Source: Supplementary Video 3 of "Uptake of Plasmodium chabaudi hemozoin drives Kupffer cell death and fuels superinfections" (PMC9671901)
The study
The authors infect C57BL/6 mice with the rodent malaria parasite P. chabaudi, examine the liver's resident macrophages (Kupffer cells), and test how the mice deal with a second infection, bacterial or viral.

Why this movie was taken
It belongs to the bacterial challenge experiments. GFP-expressing E. coli were injected intravenously into uninfected mice and into mice with malaria (about 7 days after infection, around peak parasitemia), and the exposed liver of the anaesthetised mouse was filmed by confocal intravital microscopy, 20x objective. Green: E. coli (GFP). Purple: anti-F4/80, used to mark Kupffer cells; F4/80 can also label monocyte-derived cells. The supplement says both uninfected and infected mice are shown. The sampled frames have one panel, so the conditions probably follow one another; their order is not stated. The methods give 10 min of imaging; the supplement calls the movie real-time, but no frame interval is given. The scale bar label is small and appears to read 63 µm.

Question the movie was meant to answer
How do E. coli in the liver sinusoids move and interact with F4/80+ cells, and does this differ between uninfected and P. chabaudi-infected mice?

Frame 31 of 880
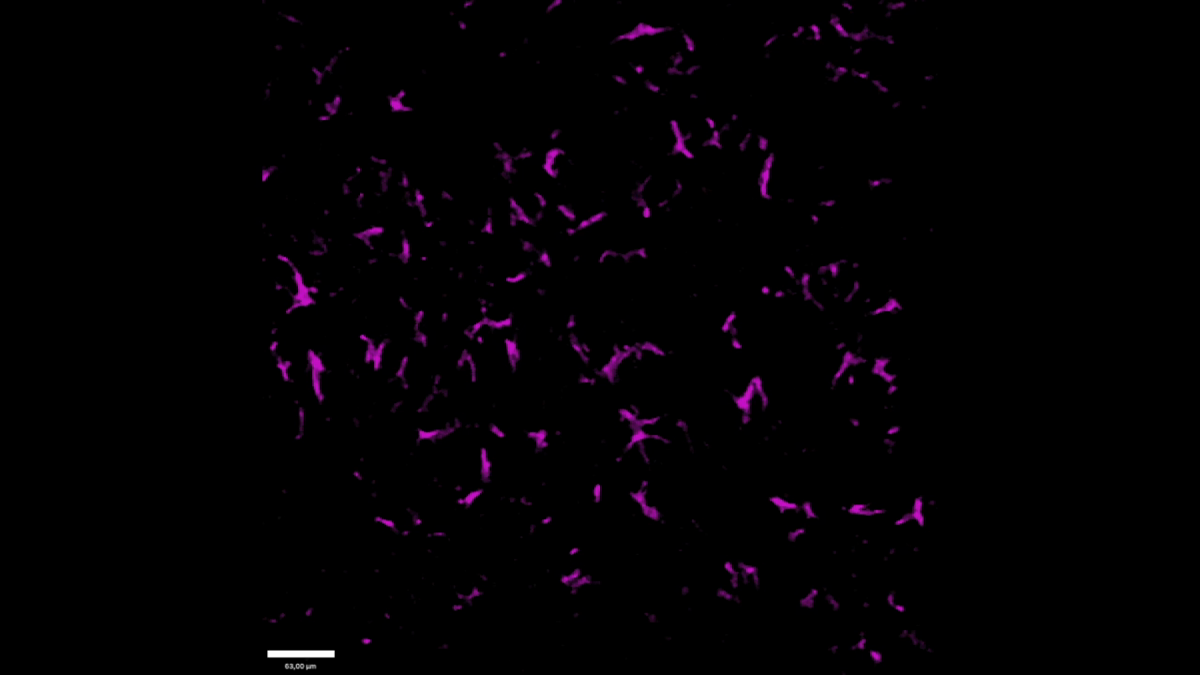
Kupffer cells, the liver's resident macrophages, sit inside the sinusoids, the narrow, slow-flow capillaries between plates of hepatocytes. In other studies of healthy liver, they anchor to the endothelium and extend processes into the lumen, where complement and scavenger receptors snatch passing bacteria from portal and arterial blood within minutes. Malaria could disturb this filter, because the same macrophages also take up parasitised red cells and hemozoin, and may be lost, remodelled or joined by monocyte-derived cells. Intravenous GFP-E. coli will test whether capture still works.

At this moment the macrophage network is in place but has no visible bacteria to handle. Many F4/80+ cells are scattered through the tissue, several tens of micrometres long, some slender and others branched with two or more arms, as expected of cells moulded to sinusoids and their junctions. Small, faint F4/80 fragments are probably processes or cell parts crossing the optical plane. Hepatocytes, endothelium and blood are unlabelled and fill the dark spaces. No GFP signal is evident, so the bacteria probably have not arrived. The dense, ramified network would fit an uninfected liver, but F4/80 alone cannot establish the condition or separate Kupffer cells from recruited macrophages.

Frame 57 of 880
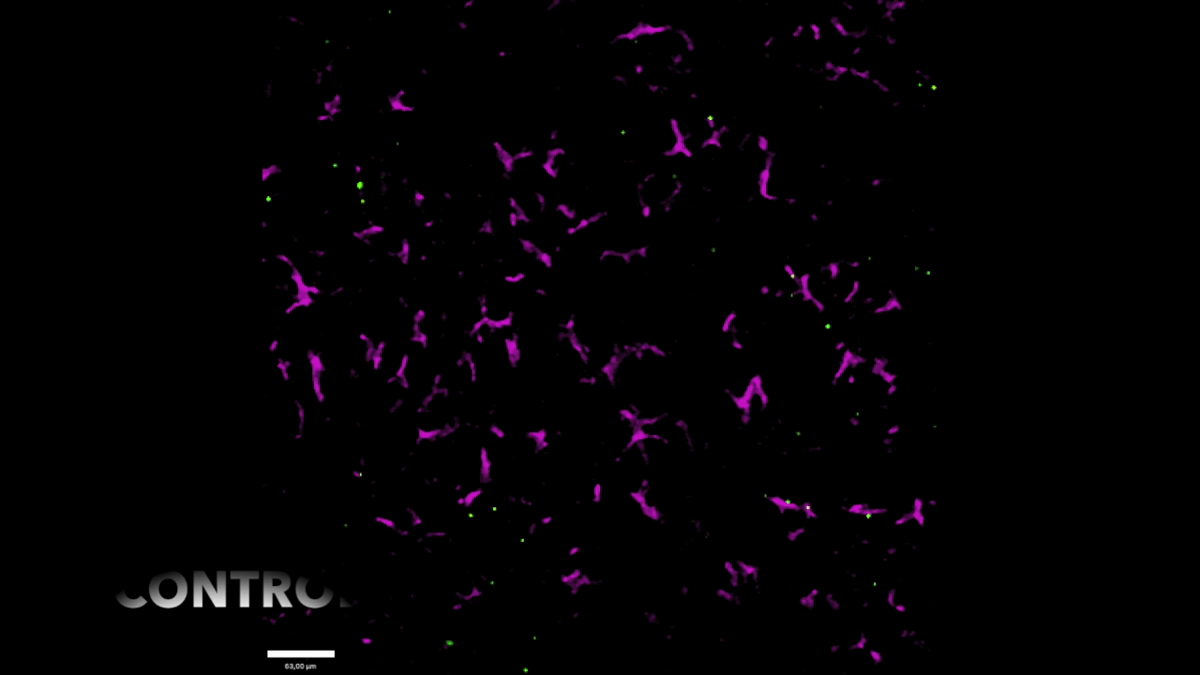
The first bacteria have reached the sinusoids, and the macrophages are starting to hold a few. The emerging "CONTROL" caption identifies this as the uninfected mouse, supporting the earlier guess. GFP-E. coli appear as isolated points and soon spread across the field, as expected of an intravenous dose entering many perfused sinusoids. Most occupy new places from one moment to the next, so they are probably passing with the blood rather than swimming.

A few stop. One bacterium stays on an elongated F4/80+ cell from the first arrivals onward, and another remains against the neighbouring cell. The macrophages themselves keep their positions, so bacteria reach them by flow and are caught by cells already in place. Complement-dependent receptors such as CRIg could provide the grip, though the movie cannot identify them or separate surface binding from engulfment. At least one point also persists away from visible F4/80, perhaps on endothelium or an out-of-plane macrophage.

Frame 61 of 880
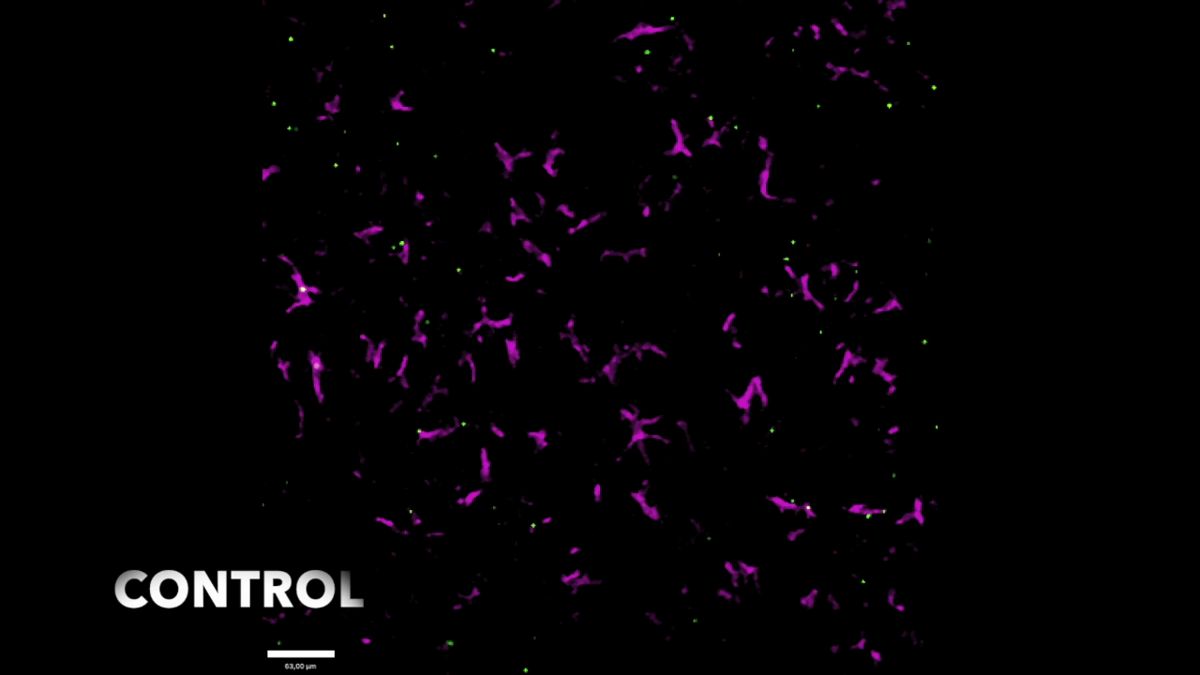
The uninfected liver's macrophages are adding captures one bacterium at a time while more E. coli arrive with the blood. An elongated F4/80+ cell that was empty now holds a bacterium over its body, and another macrophage holds one at its end; both stay put once they appear. A large branched cell has a bacterium at its centre too, but that contact is too new to call a capture. The earlier captures also remain, so binding appears to withstand sinusoidal flow, probably through receptors on the macrophage surface.

Contact does not always last: a bacterium at the tip of another F4/80+ cell is gone, as is a brighter point, perhaps a small clump, that lay away from any large macrophage. They may have washed on or left the optical plane. The macrophages have not visibly moved or changed shape, which fits capture by cells already in place rather than pursuit. Several bacteria also remain stationary with little or no F4/80 beside them, so arrest is not confined to visible macrophages.

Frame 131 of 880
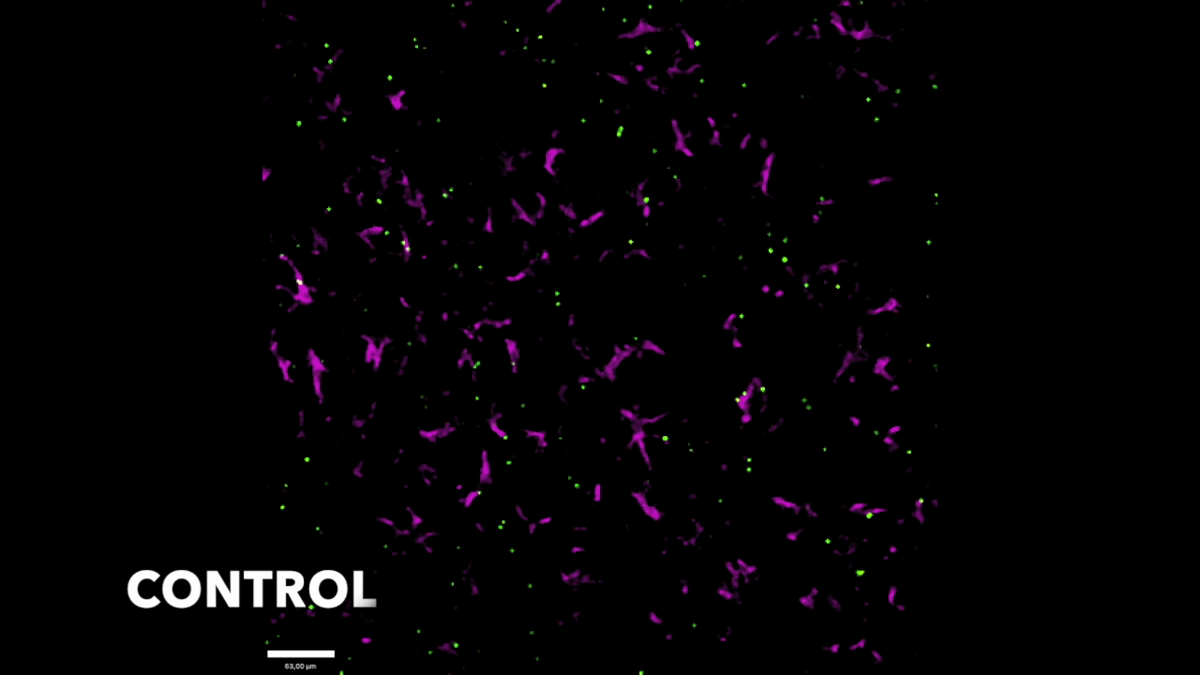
The uninfected liver keeps accumulating E. coli, because more bacteria stop than leave: stationary ones rise from about a dozen to nearly ninety, while about twenty others per scan are seen once and gone, as expected of bacteria carried past by blood.

The bacterium at the centre of the large branched macrophage, too new to judge earlier, stays there for many scans and so counts as a capture. It then shifts about 7 µm onto one arm within two scans and stops again, and a second soon lies near where it had been. Held bacteria can therefore move over the cell, dragged by flow or carried by the macrophage. Another macrophage, with only a passing contact at the start, gains one and then three along its edges. Its F4/80 outline becomes patchy as several other cells fade and new ones appear, so a slow focal shift explains this better than remodelling.

Binding is less secure than I suggested: the elongated cell loses the bacterium over its body early, by detachment, GFP loss after uptake or the focal shift.

Most stationary bacteria, roughly four in five, have no F4/80 beside them in this plane. Endothelium or macrophages above and below could hold them.

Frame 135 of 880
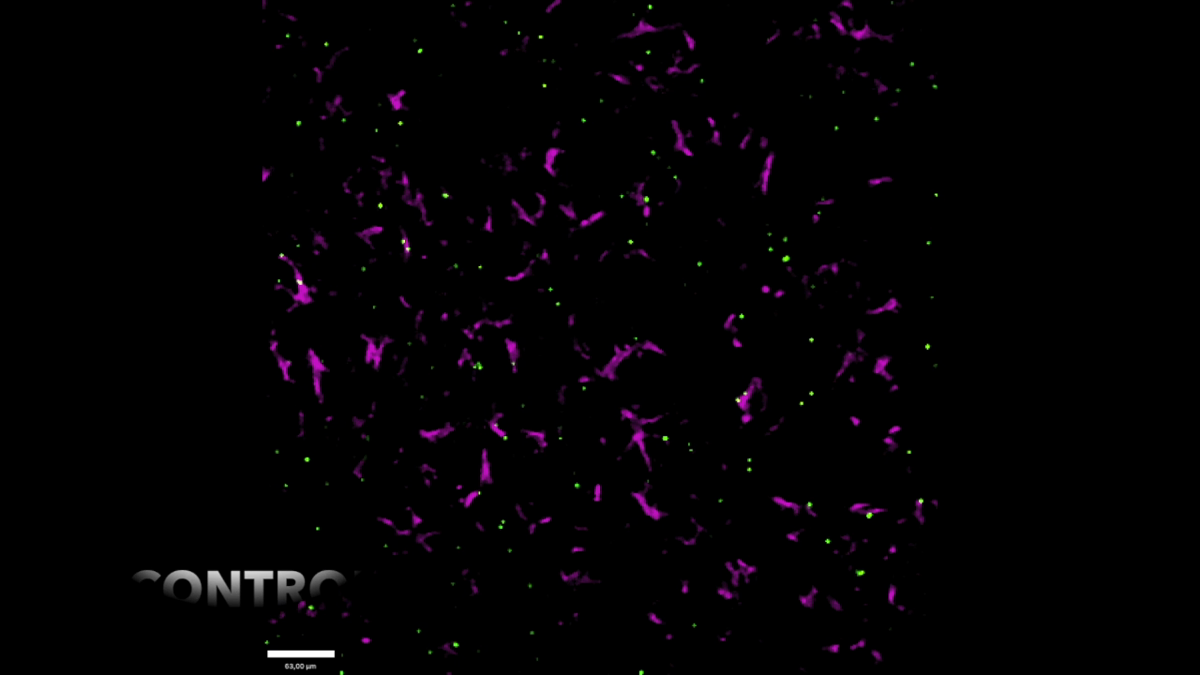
The uninfected liver now holds two populations of E. coli at once, one arrested and one still passing through. The large branched macrophage keeps its bacteria close together on one arm, a smaller F4/80+ cell nearby keeps its pair, and many points away from visible F4/80 also stay, so these are probably held against flow by adhesion. Other bacteria turn over in a single step: a bright doublet far from any large macrophage vanishes, as do several single points, while new ones appear elsewhere, including one at the end of an elongated macrophage. Such jumps fit transport by blood, though bacteria leaving the focal plane would look similar. Only one new scan falls in this interval, so the newcomers cannot yet be called captures.

The patchy macrophage loses one of its three edge bacteria and keeps two. The macrophages hold their shape and position, which makes a focal shift an unlikely cause of this turnover.

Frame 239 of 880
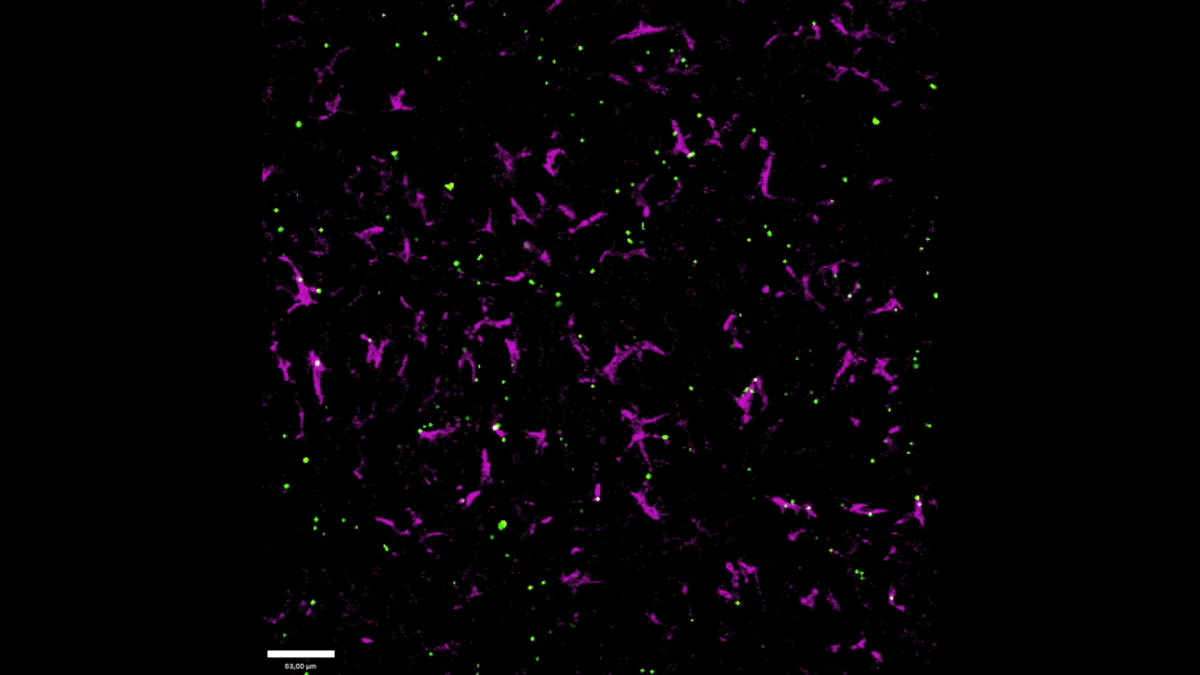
The uninfected liver's macrophages are now gathering several bacteria each, so early captures do not exhaust a cell's ability to bind more. The large branched macrophage keeps a bacterium on one arm and later gains another at its flank. A neighbouring branched cell takes one midway and holds it to the end, while a flatter macrophage briefly touches one, then collects a row along its edge that persists. A short F4/80+ cell builds a bright clump over its middle beside the bacterium at its end, and the patchy macrophage regains bacteria too. All this happens with the cell bodies in place, consistent with repeated catching from flow. Across the tissue, stationary bacteria rise from about 90 to 160 while some twenty per scan still pass, so the blood remains well supplied. An elongated macrophage acquires a bright bacterium only at the end, too recently to call a capture.

The smaller cell loses the pair I took as firmly held, through detachment, GFP loss after uptake or a focal change. Away from visible F4/80, one point builds into a bright cluster, probably by accumulation, since division would be slow on this timescale. The fine F4/80 specks appear field-wide at once, so they are an imaging change rather than macrophage fragmentation.

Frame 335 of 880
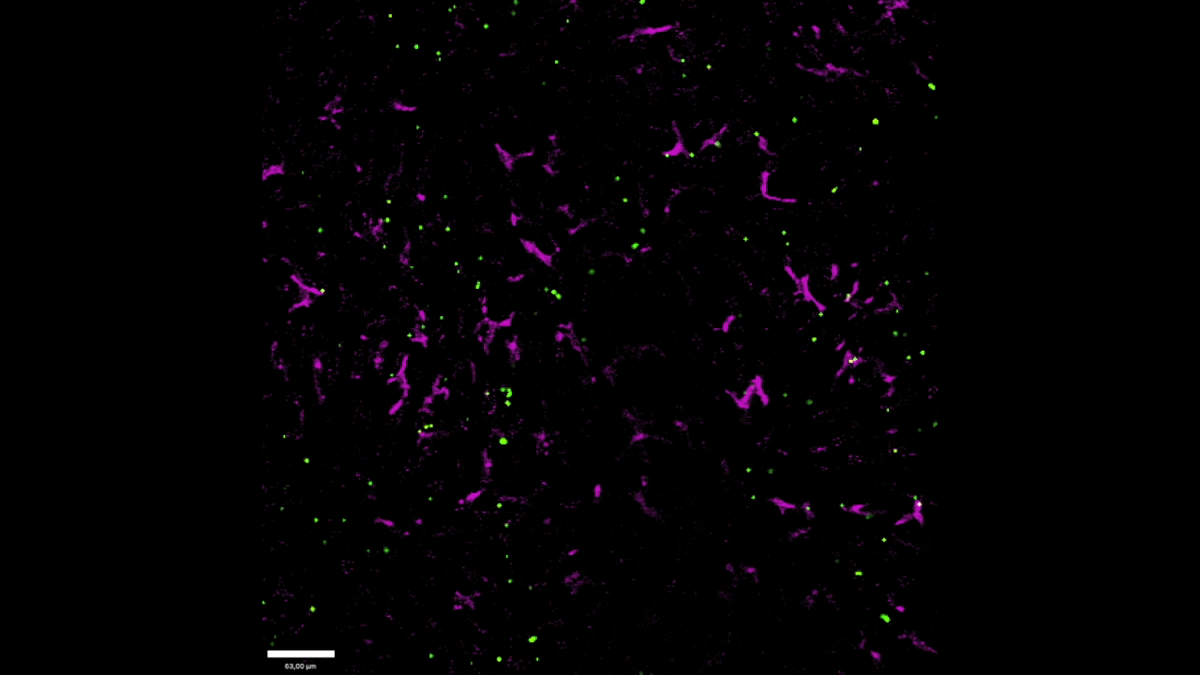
The uninfected liver's macrophages now show selective retention: some E. coli stay for the whole interval while others leave or lose their signal. On the large branched macrophage, the bacterium on one arm fades in place over about eight scans while the cell's F4/80 stays steady, which suggests GFP loss after uptake, though a small change of depth would look the same; the one at its flank stays. The flatter cell keeps its row even as its own F4/80 dims. The elongated cell's late arrival is gone almost at once, so it was never a capture. A macrophage carrying three bacteria loses or dims them stepwise while its outline sharpens into a V.

Focus matters here: F4/80+ cells fade across one broad region while others sharpen, which suggests slow tissue drift rather than death or migration. The short cell shows the consequence. Its F4/80 sinks almost to background, but the clump at its end stays bright in the same place, so bacteria with no F4/80 beside them can belong to a macrophage just out of plane.

More bacteria gather late next to that cell. The bright cluster I attributed to accumulation dwindles and is lost. Stationary bacteria in view fall by about a third and in-focus F4/80 falls more, so drift, not clearance, may account for the loss.

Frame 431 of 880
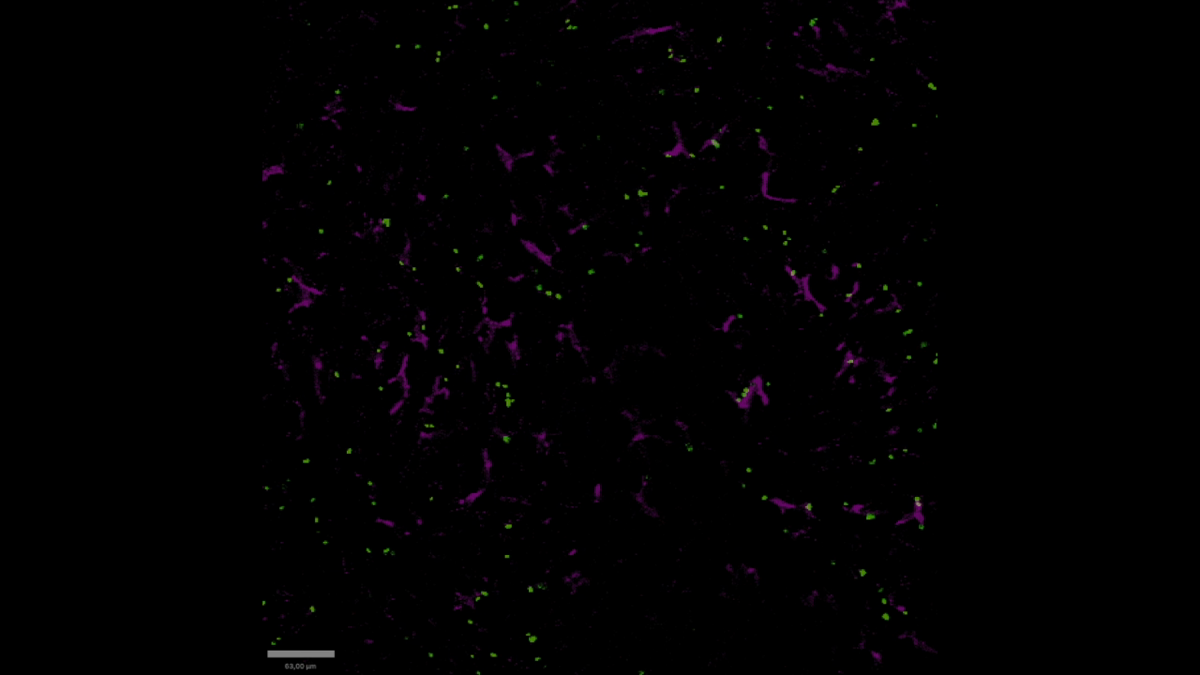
The uninfected liver goes on trapping E. coli, with no sign that binding is saturated. Stationary bacteria first dip to about 90 and then recover to about 130, so the sparseness I noted earlier does not support clearance. Fewer bacteria pass in single scans than before, about nine per scan against twenty, which would fit a falling number in the blood, although the drift that takes macrophages out of view would also hide passing bacteria. The V-shaped macrophage, which had shed its earlier load, picks up bacteria again midway and keeps a small cluster, so release or uptake leaves it able to bind more. A ragged F4/80+ cell also gains a pair early and holds it. Retention remains selective: a branched macrophage keeps a bacterium at one tip for the first part of the interval, then loses it.

The group away from clear F4/80 persists throughout. One of its clumps lies where a short F4/80+ cell held it before fading from focus, so at least that one is probably on a macrophage out of plane; the holder of the others is unknown. Several macrophages dim and recover in place, which fits focal drift rather than death.

The final dimming affects the scale bar too, so it is an edit, not bacterial killing, and probably closes the control segment.

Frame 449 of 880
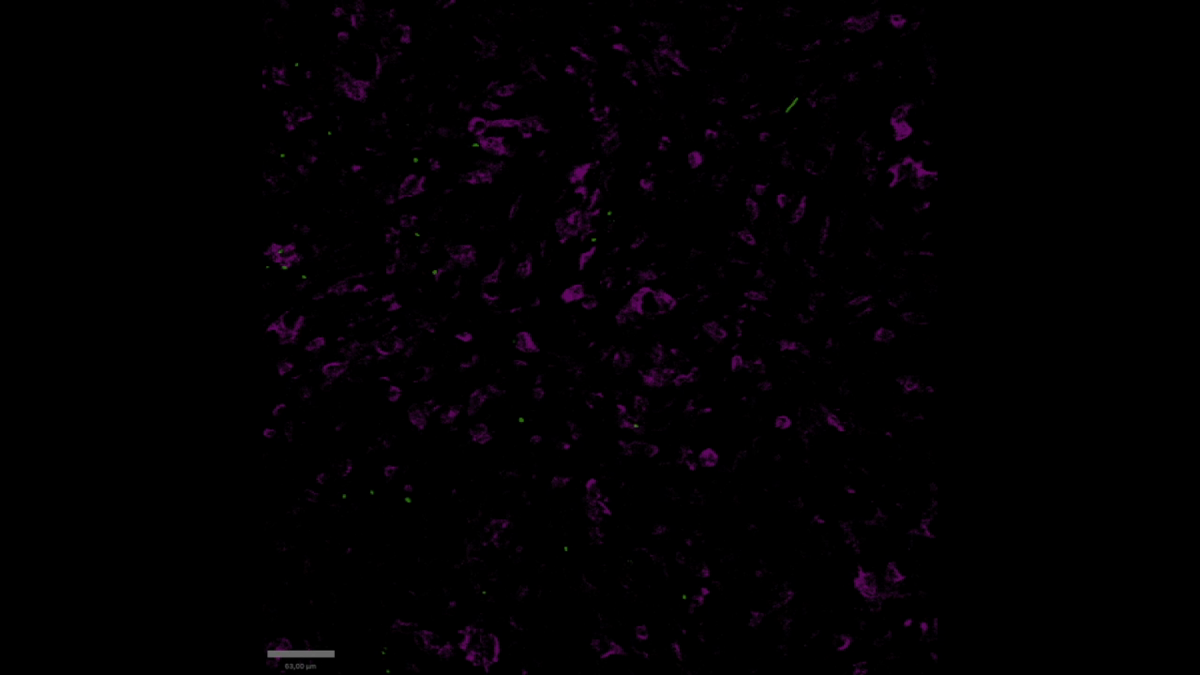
The movie has moved to a different liver, almost certainly the *P. chabaudi*-infected one, and its F4/80+ population looks reorganised. The slender, branched macrophages of the control give way to many rounded or swollen cells. Some are compact and roughly 15 µm across, while others are bulky and ragged, often with a dark interior. This fits Kupffer cells enlarged by taking up parasitised red cells and hemozoin, which gathers in sinusoidal macrophages of *P. chabaudi*-infected mice (PMC4242621), probably alongside recruited monocyte-derived macrophages, but F4/80 cannot separate them. The dark interiors may be nuclei or ingested material, since the antibody mainly outlines the surface; the widest gap may be a sinusoid the cell wraps around.

*E. coli* are already present but sparse, about 25 in view even after allowing for the fade-in. A few touch F4/80+ cells, including a ragged one with more than one point, while others lie apart; none can yet be called captured. One streak, about 20 µm long, is probably a bacterium swept along during the scan, or a filamentous cell. The low number may simply reflect early arrival, so comparing it with the loaded control would not yet show impaired trapping.

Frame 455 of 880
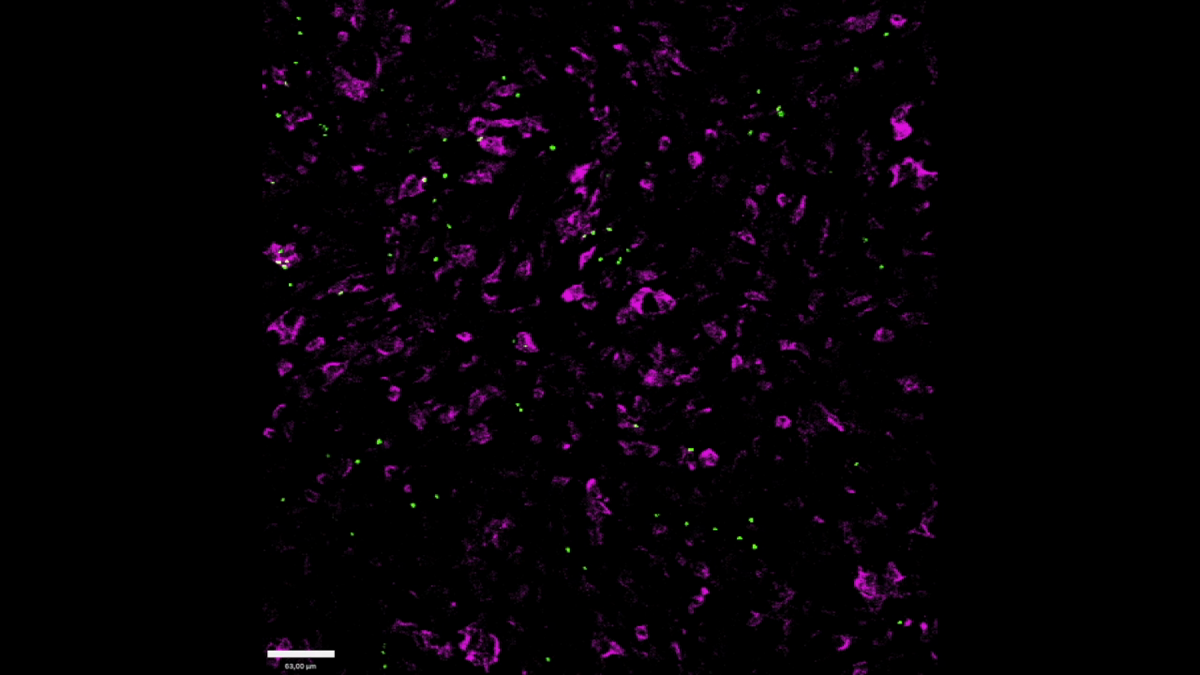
The second liver, probably the infected one, is being flooded with *E. coli*, and some of its F4/80+ cells can already hold them. Bacteria in view rise from about 25 to 70 within two scans; this remains after allowing for the fade-in, so the opening sparseness was real and marks the front of the bacterial dose. The ragged cell keeps its first bacteria and gains more, and one settles against a bulky cell beside an elongated macrophage, so the swollen population has not lost all ability to bind. New contacts appear on a hollow-looking cell and a compact one, but these are too recent to call captures. GFP overlaps F4/80 at several contacts, though this cannot separate surface binding from engulfment.

Most other points change position or arrive anew, which fits delivery by blood. The long streak is gone by the next scan, supporting a bacterium swept past rather than an arrested filament. A few bacteria persist away from clear F4/80, as in the control, perhaps on endothelium or out-of-plane macrophages.

The macrophages stay in place. Many visibly lack bacteria, but it is too early to infer impaired capture.

